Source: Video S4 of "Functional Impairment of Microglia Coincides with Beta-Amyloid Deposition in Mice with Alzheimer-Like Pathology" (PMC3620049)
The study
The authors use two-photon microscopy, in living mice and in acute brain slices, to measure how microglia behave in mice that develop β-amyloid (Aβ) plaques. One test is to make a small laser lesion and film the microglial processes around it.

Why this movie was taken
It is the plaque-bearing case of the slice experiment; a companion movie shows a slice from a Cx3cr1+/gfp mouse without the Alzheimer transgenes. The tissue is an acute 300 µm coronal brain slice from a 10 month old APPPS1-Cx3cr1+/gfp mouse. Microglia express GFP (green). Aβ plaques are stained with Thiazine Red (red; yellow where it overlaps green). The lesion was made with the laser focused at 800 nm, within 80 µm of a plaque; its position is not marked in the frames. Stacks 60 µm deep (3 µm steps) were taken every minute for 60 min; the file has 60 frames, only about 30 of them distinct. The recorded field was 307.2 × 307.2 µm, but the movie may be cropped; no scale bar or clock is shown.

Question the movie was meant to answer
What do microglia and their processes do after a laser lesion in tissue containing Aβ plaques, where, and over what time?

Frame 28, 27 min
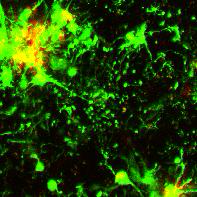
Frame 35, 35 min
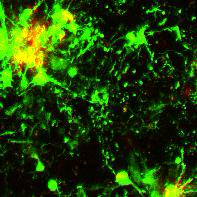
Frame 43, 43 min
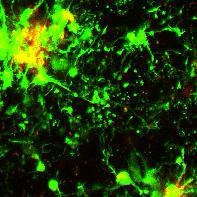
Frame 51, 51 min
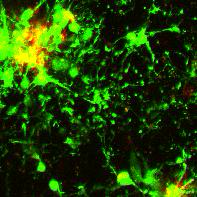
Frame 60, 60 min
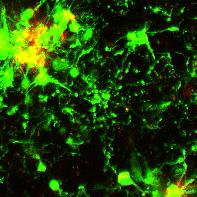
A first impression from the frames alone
Plaque material becomes uncovered on the lesion-facing side late in the response. Seen: a small part of the plaque shoulder that is mostly GFP/dye overlap or GFP early on shows a distinct Thiazine Red-dominant spot from about 40 min. The spot is clear at 48-60 min and absent or only faintly orange before about 30 min. Dye in the rest of the plaque looks stable. Inference: plaque-engaged microglia may pull membrane off Aβ locally while they supply or rearrange processes near the lesion, a trade-off between plaque cover and wound response. The notes treat the plaque as unchanging. Alternatives are GFP bleaching, slow z-drift bringing a different depth into the stack, or ordinary turnover of the coat.

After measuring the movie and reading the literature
A microglial edge retreats, exposing plaque material
In one brain slice, the edge of one microglial cell drew back a few micrometres in steps and left a small, stationary piece of amyloid plaque visibly uncovered; this happened once, and whether the laser wound caused it is untested.

Two tests that the causal claim needs cannot be run here: a recording without a lesion, and plane-by-plane contact between cell and plaque. What follows is one event in one movie.

Microglia wrap amyloid plaques. The first reader saw a patch of plaque lose its green cover late in a wound response and proposed that cells trade plaque cover for wound repair. The patch is real; the trade-off is untested.

The patch is a small stained body on the plaque's right shoulder, present from the first frame. After drift correction its dye is unchanged (163 to 167), as is the reference plaque (213 to 214), while GFP over it falls from about 235-240 to 97-150 from frame 50. Of 1610 dye-positive pixels, 41 lost more than 50 grey levels and 37 are this patch. Some distant structures change slowly, so slight depth drift is likely, but close neighbours change little and the loss is stepwise. Saturated GFP on about a third of the dye could hide other losses.

Partial exposure comes at 25-28 min, partly reverses, and lasts only from about 47 min. The visible cause is the flank of one bright cell stepping back about 3.5 µm. A projection shows a cleared line of sight, not proven loss of contact.

Is the wound responsible? Against: the flank retreats toward the plaque; the lasting step follows the plateau of GFP at the lesion; the patch is about 54° off the plaque-lesion direction; the lesion-facing coat sector lost little. One other dye site does the opposite, exposed, then briefly covered, then exposed. For: plaque cover was nearly steady for the first 22 min, the first exposure coincides with rising GFP at the lesion, and the coat's fringe does send a process there. I put ordinary reshaping of a plaque-associated cell at about 55% and lesion-linked withdrawal at about 27%.

None of the three other movies can settle it: S2 displays its dye in green too, and S1 and S3 are the non-plaque genotype.

The paper prints the patch: red at 60 min in Fig. 1C, yellow-green at 0 min, unmarked, and the passages read do not discuss it. The nearest opened follow-up, PMC7189379, lesions AD-like mice but does not follow plaque cover in the passages read. Incomplete cover is described in fixed tissue. Bolmont 2008, the likeliest live precedent, could not be opened. I rate this a new case of a known kind.

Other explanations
A. Lesion-linked withdrawal (trade-off), about 27%. For: cover is steady before about 22 min, partial exposure begins while lesion GFP is rising, a process tip runs from the coat fringe toward the lesion in the first half, and the lesion half of the plaque lost 60 px against 2 on the far half. Against: 52 of those 60 are this one spot, and without it the halves barely differ (-5.0 versus -3.9); the edge moves toward the plaque, not the lesion; lasting exposure follows the plateau; the sector facing the lesion is largely spared. Withdrawal of one flank while the same cell extends elsewhere is not excluded, since cells cannot be separated.
B. Cell moved at another depth and only the projected overlap changed, about 12%. A 60 µm projection cannot test this.
C. Drift, bleaching, scaling or compression, about 5%. For: slow changes in some distant structures. Against: stable spot and reference dye, a local stepwise change, little change in neighbours.
D. Plaque material moved or grew, about 1%. Against: the spot is stationary with unchanged red.

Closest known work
Nearest opened: PMC3620049 (source), the same field with the patch visible but undescribed in Fig. 1C.
PMC7189379 (opened, passages): two-photon laser lesions in AD-like mice, attenuated response and slower processes near plaques. Same: assay and setting. Differs: passages read do not follow plaque cover.
PMC11660520 (opened, passages): fixed 3D imaging, microglial cover of plaques often incomplete. Same: partial cover. Differs: no time course.
PMC6528326 (opened, passages): plaque-perimeter cover by APOE genotype and sex. Differs: fixed tissue.
PMC4370641 (opened, passages): microglial engagement of new plaques over days to weeks in vivo. Differs: no minute-scale cover, no lesion.
PMC10929239 (opened, passages): slice imaging of processes toward ATP and injected Aβ-42, P2RY12-dependent. Differs: gain of contact, not loss.
PMC3844768 (Bolmont 2008): tried, not open; a lead only.
Left as new: one minute-scale example of plaque losing projected microglial cover after a lesion. That is a new instance, not a new principle.

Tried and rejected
Unmixing of GFP bleed into red (slope 0.30): used only to mask dye, since the two maximum projections need not share a depth.
S2 as a second plaque case: dye is shown in green as well as blue.
Small plaque at bottom right as far control: 318 px, 5 lost more than 50 levels, 0 gained more than 50; small and weak.
Near-half versus far-half trend: carried by this one spot.
S3 as a measure of ordinary edge loss (186 of 629 thick px lost, against 40 of 2939 in S4): dropped as evidence, because S3 also has a lesion and different cells.
A common frame jump behind the spot and the mirror site: not supported, step correlation -0.09, and 52% of circular shifts are at least as large.
A ring-like GFP loop beside the mirror site at frames 45-48: noted only.

